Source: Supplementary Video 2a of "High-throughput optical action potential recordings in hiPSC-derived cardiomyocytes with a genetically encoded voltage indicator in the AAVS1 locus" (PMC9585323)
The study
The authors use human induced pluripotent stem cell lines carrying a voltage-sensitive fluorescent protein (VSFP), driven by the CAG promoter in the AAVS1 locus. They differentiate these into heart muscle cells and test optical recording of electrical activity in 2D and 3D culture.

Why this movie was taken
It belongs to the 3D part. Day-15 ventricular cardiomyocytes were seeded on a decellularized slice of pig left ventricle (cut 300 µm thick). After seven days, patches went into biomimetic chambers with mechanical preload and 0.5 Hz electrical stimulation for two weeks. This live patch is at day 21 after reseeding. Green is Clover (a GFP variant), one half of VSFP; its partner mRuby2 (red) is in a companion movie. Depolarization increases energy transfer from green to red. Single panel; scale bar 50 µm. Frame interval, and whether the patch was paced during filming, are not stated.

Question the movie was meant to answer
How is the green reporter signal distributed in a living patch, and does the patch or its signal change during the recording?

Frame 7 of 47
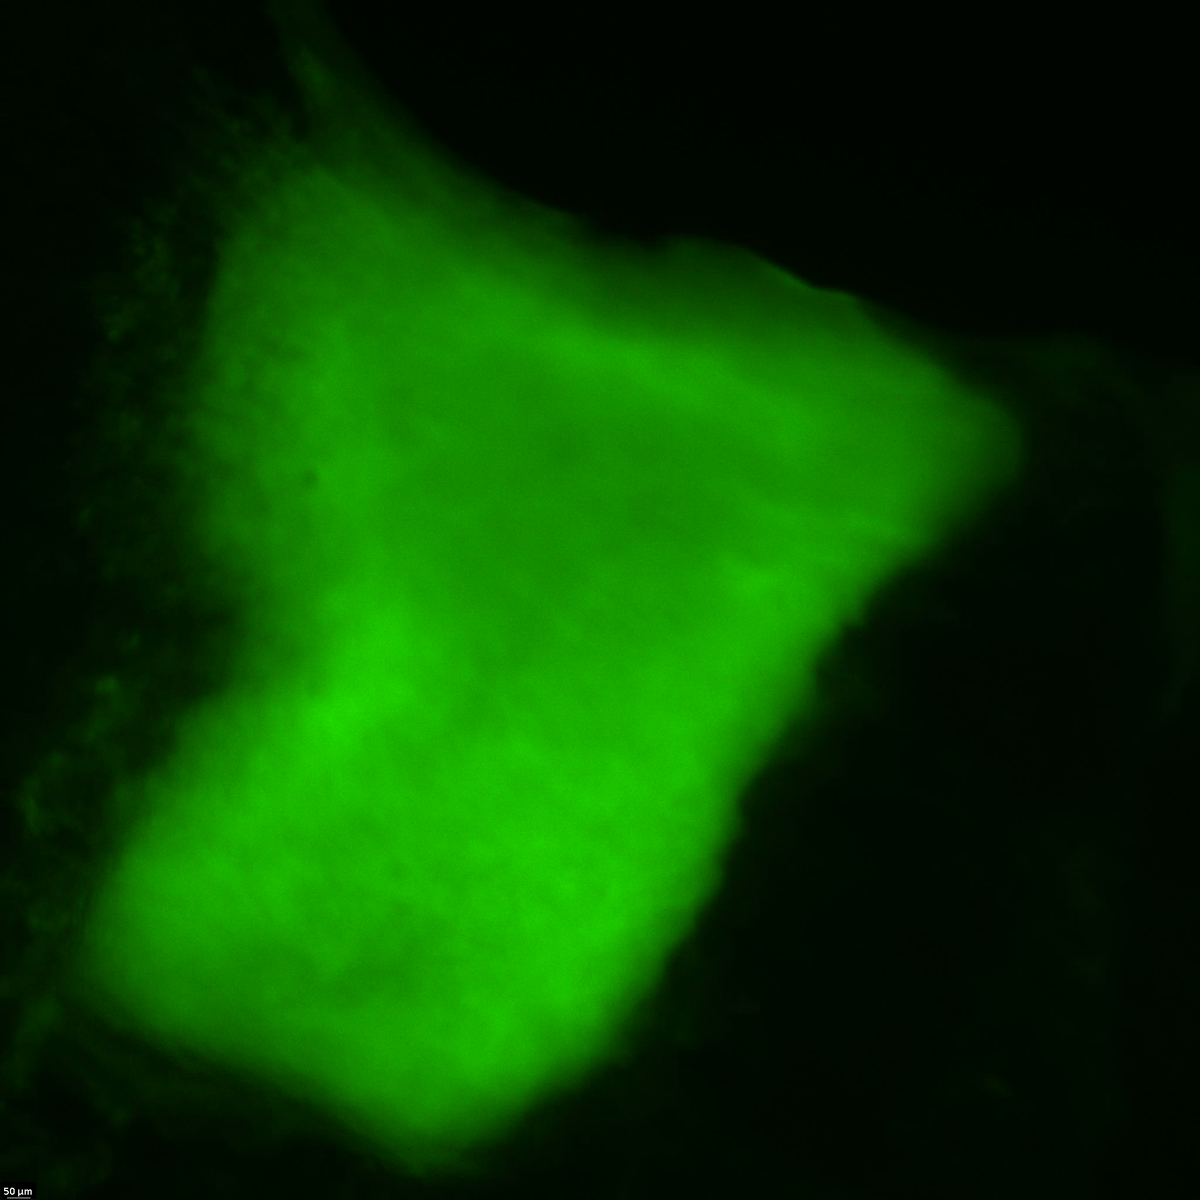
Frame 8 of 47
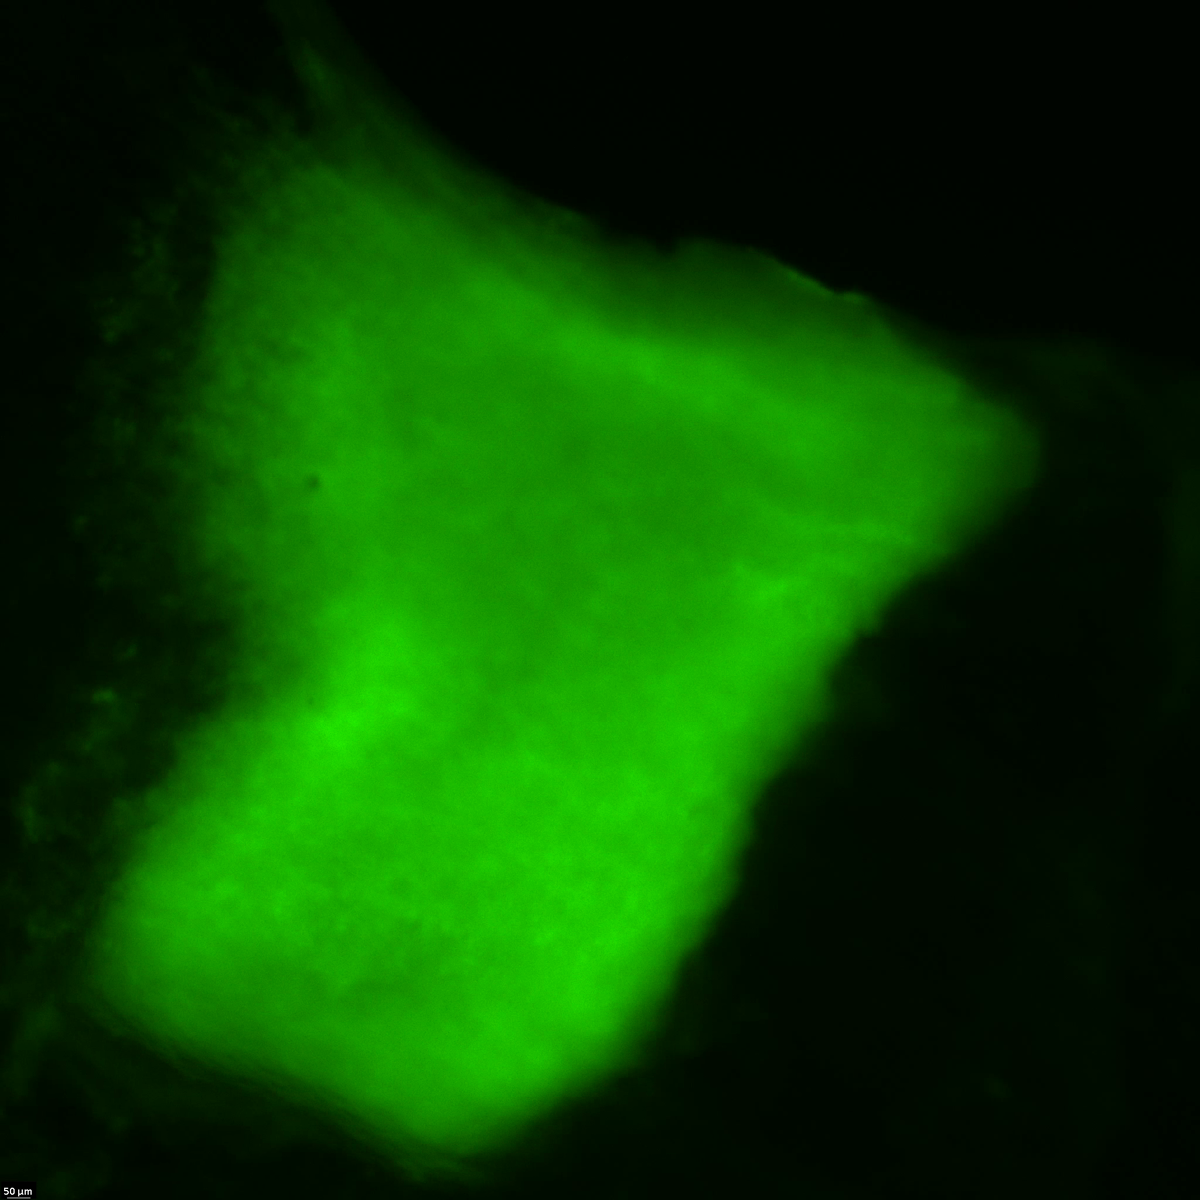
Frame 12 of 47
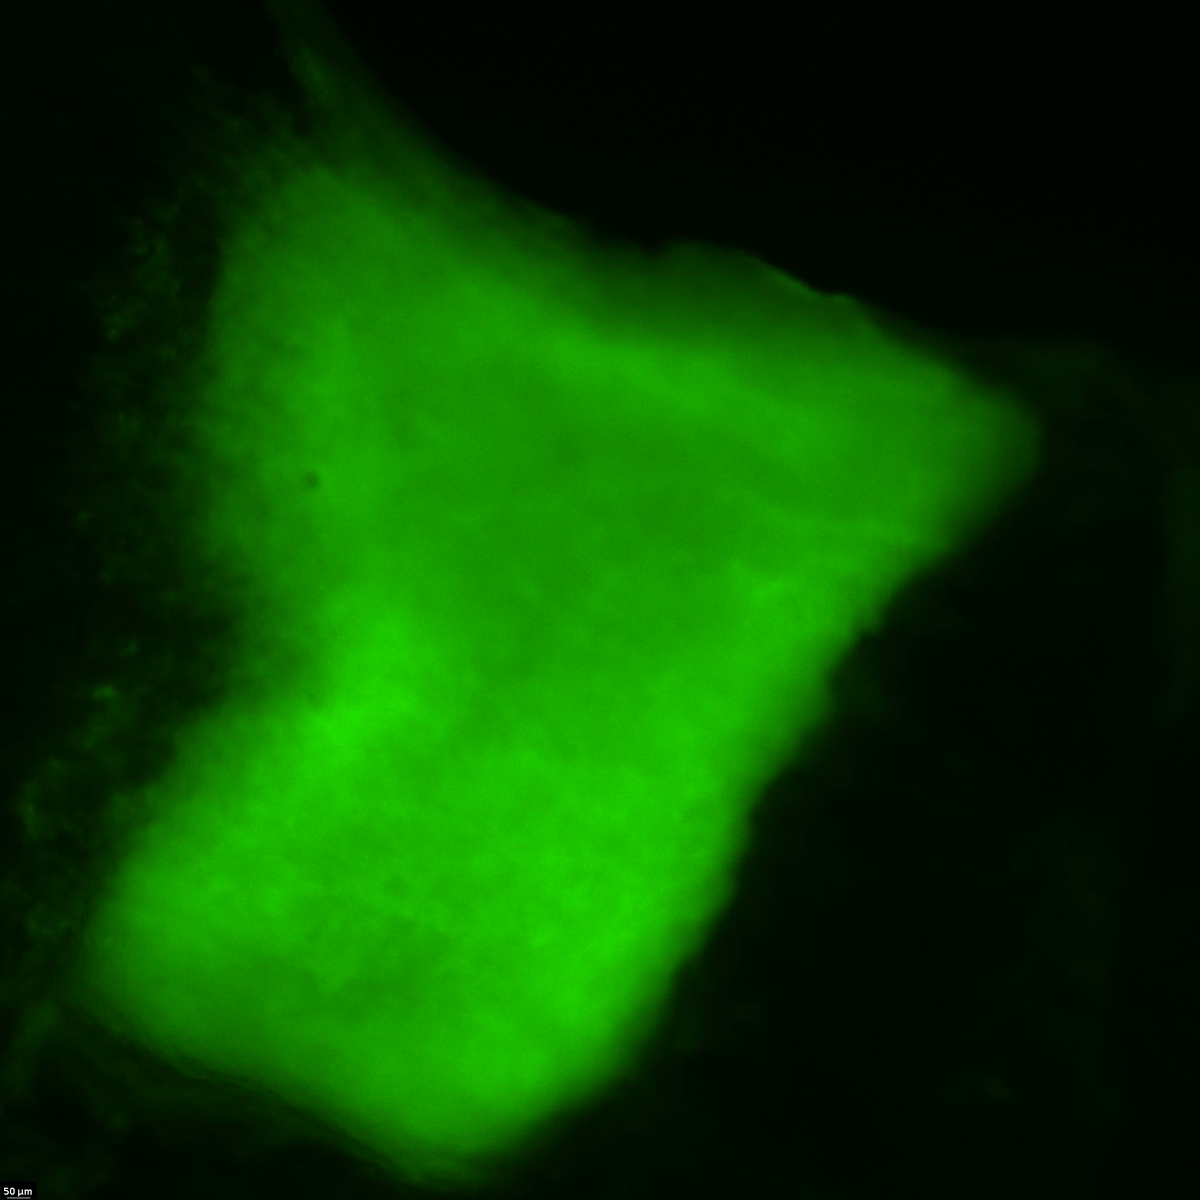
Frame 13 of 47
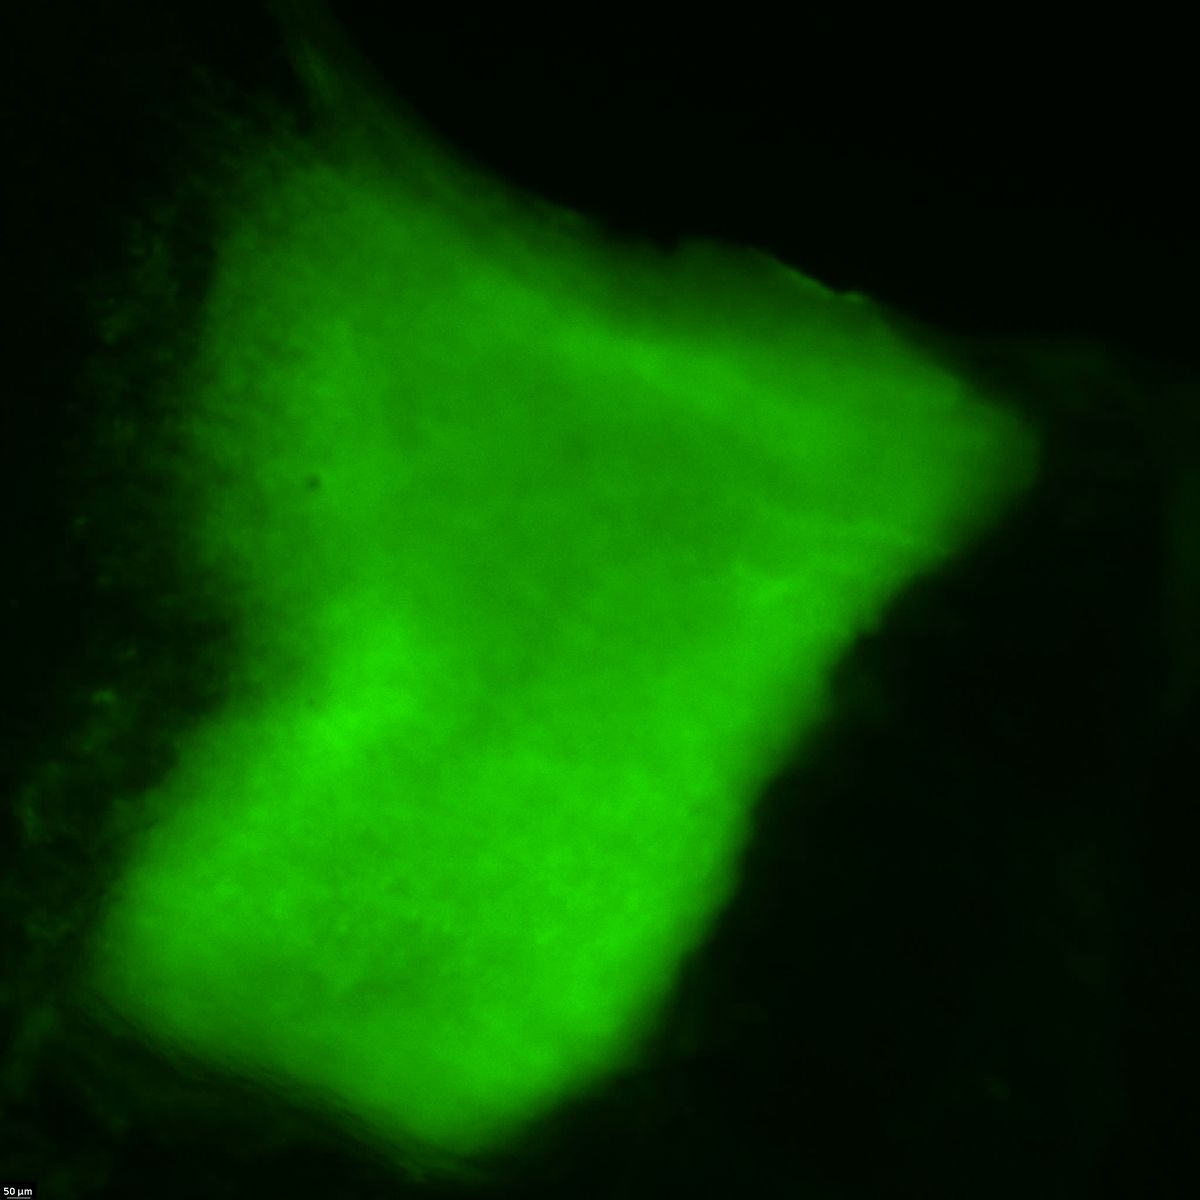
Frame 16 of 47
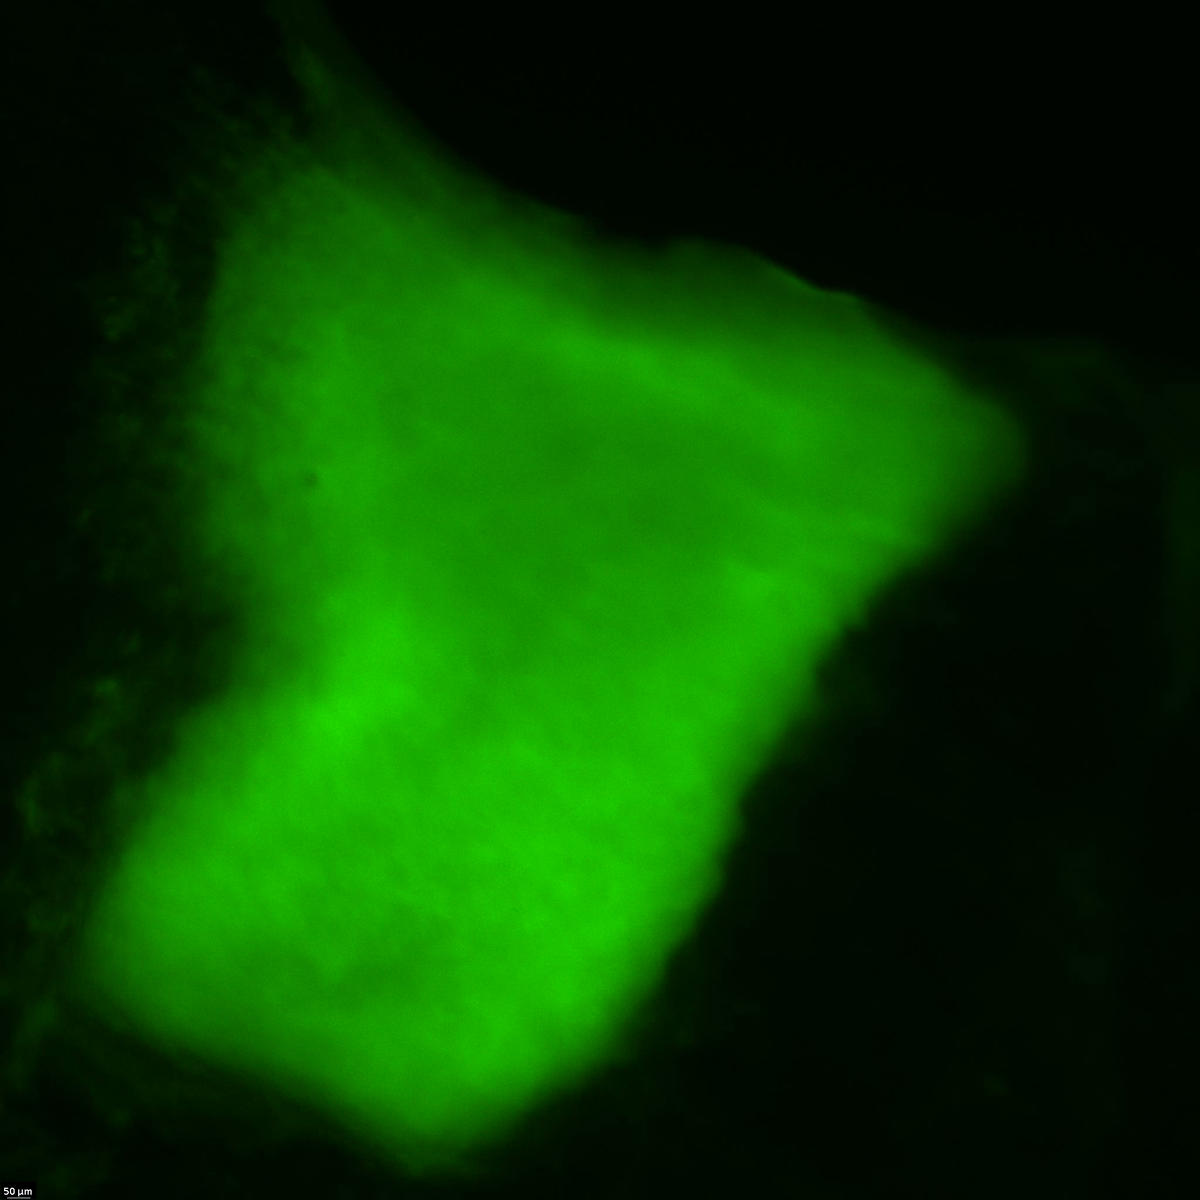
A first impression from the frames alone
Clover is nearly recovered while the tissue is still deformed, as if voltage recovers before force. The notes measure about 3% dimming in tracked tissue during whole-patch shortening (7, 16) but only about 1% in the bulging state (12, also 3), although margins are still displaced by 15-30 µm and the interior also softens. If the bulging state is late in the beat, the sensor returns toward rest before the shape does. Heart cells generally repolarize before they have fully relaxed, so this order is physiologically sensible. It also weakens the idea that any softening of the image is enough to dim Clover. Movement in depth could still be larger during whole-patch shortening, so a purely optical cause remains possible.

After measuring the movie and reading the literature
Green dimming mostly follows movement in heart patch
In one beating lab-grown heart patch the green voltage reporter dims in proportion to how far the tissue moves, so green alone does not show voltage recovering before shape; adding the separately filmed red partner suggests it might, but only if shape is judged by displacement rather than by shrinkage in area.

The decisive tests cannot be run: the two colours were filmed separately, the frame interval is unknown, and no contraction-blocked patch was filmed. Two tests that could be run came out against the claim as written.

The patch beats, and this slow movie catches about one deformed frame per beat. Three frames show whole-patch shortening (7, 16, 30), three a bulge (3, 12, 40), two an intermediate shape (21, 35). The first reader saw about 3% dimming in shortening, 1% in the bulge, and proposed that voltage recovers before force.

The dimming difference is real: 2.1-2.3% in 3 of 3 shortening frames, 0.5-0.8% in 3 of 3 bulge frames, 0.03% or less in rest controls. But the bulge is a smaller deformation. It keeps 32% of the dimming and 32% of the displacement, and dimming follows displacement with r = -0.96 to -0.99. Green led displacement in only 6 of 9 frame pairs, barely. This is close to the reader's own refutation criterion. By area, the bulge has already fully recovered (3 of 3 frames), so no lead exists on that measure (0 of 81 combinations).

The red companion partly rescues the idea. In 3 of 3 shortening frames red brightens about 0.5%, the opposite sign expected of FRET, though its texture softens; in 3 of 3 bulge frames both colours dim. Red-minus-green keeps 15% (7-20%) of its shortening value in the bulge while a third of displacement remains; this held in all 81 combinations, which come from only 12 frames and are not independent. However, red and green shortening frames are different states, with strain 6-12% against 21-25%, and in some locally matched tiles red does not brighten. A colour-dependent effect of tissue thickness could also contribute.

Shapes sort along a cycle of about 4.6 frames better than chance in both movies, but the direction, bulge late, is inferred, and displacement is not force.

Seen: green dimming scaling with movement, and colours diverging in shortening. Untested: cause, time direction and force. All of this is one patch.

The paper shows opposing green and red action-potential traces and separate force, never both against time (other figures). Repolarization ending before mechanical systole is normal, and distortion of single-colour voltage signals by motion, corrected by ratio, is established. Little is new: one further preparation where green alone misleads.

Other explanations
1. Green dimming is mostly movement/optics (leading rival; as sole cause 15%, as contributor near certain). For: r -0.96 to -0.99 with displacement; same dimming per pixel in frame 12 and 7/16; area and total signal fall only in shortening. Against as sole cause: red has the opposite sign in 3 of 3 shortening frames; onset frames carry signal with little motion.
2. Colour-dependent optics of a thicker, shrunken patch (15%). For: red-minus-green is 2.7 / 1.4 / 0.4 as area change in green is -5 / -0.6 / +0.5%, so a thickness effect could mimic loss of voltage signal in the bulge. Against: intermediates keep half the signal with little area loss; bulge area is above rest yet signal stays positive in 85 of 96 tiles; 2D green dips lack comparable red dips.
3. Unequal states compared between colours (25% that it creates the apparent lead). For: strain and area mismatch above. Against: signal fraction stays 0.07-0.20 over every pairing and 0.10-0.18 over tracking settings.
4. Time reversed by aliasing, bulge first (20%). Frame interval unknown. Against: near-rest frame 25 dims 0.23% at 1 px with a flow opposite to the bulge, while bulge-like frame 45 dims only 0.09%.
5. Codec: explains much fine softening in frame 12 and 0.1-0.2% intensity steps, not the 2% change.
6. Bleaching, lamp flicker: excluded at this size; signal far from tissue changes less than 0.7%, no net bleaching.
7. Tracking bias: up to -0.3% in the frame 7 field, -0.05 to -0.09% in the frame 12 field; small, but in the claimed direction.

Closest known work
Nearest for the biology: PMC4139393 (opened, abstract and introduction): mechanical systole normally outlasts repolarization (positive electromechanical window). Same order; whole hearts with ECG, pressure and action potentials, not an optical patch.
Nearest for the method: PMC8901740 (opened, passages): in contracting iPSC cardiomyocytes single-colour green is distorted or inverted by motion and the green/red ratio restores the action potential. Same lesson; single cells, different sensor.
PMC10952556 (opened, passages): review; motion mainly distorts the repolarization phase, so tracking plus ratiometry is advised.
PMC7264405 (opened, passages): tracked mapping of beating versus blebbistatin-treated rabbit hearts, the control missing here.
PMC6754438 (opened, passages): simultaneous AP, calcium and contraction in hiPSC-CMs with dyes.
PMC6224482, PMC9172765: abstracts only, in search results.
What is left as new: only that this mix of motion and voltage can be measured in this one VSFP patch; no new principle.

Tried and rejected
Green-only recovery ahead of shape: 6 of 9 pairs, margins 0-0.07; rejected.
Area as the shape measure: 0 of 81 combinations show a lead; counts against the claim.
Total fluorescence (-5 to -6% in 7/16/30, -0.2 to -0.3% in bulge): not used, area changes too.
Tile regression on area change within frames: slopes -0.004 to 0.08; simple concentration does not explain the signs.
Locally matched tiles (8-59 per pair): red-minus-green per px 0.13-0.22 shortening, 0.035-0.07 bulge; sparse. In several matched sets red also dimmed or was flat in shortening (pairs 30/39: -0.36%; 7/11: 0.00), against the simple opposite-sign picture.
Tile medians in red: +0.17 to +0.27% in shortening, weaker than means; intermediates turn negative.
Minimal-arc period search put green at 4.67 frames with poor ordering. In the linear beat count red frame 44 is out of order, and green frames 7 and 21/35 share a phase.
Frame sharpness: confounded by keyframes.
2D movies as loop control: not usable.

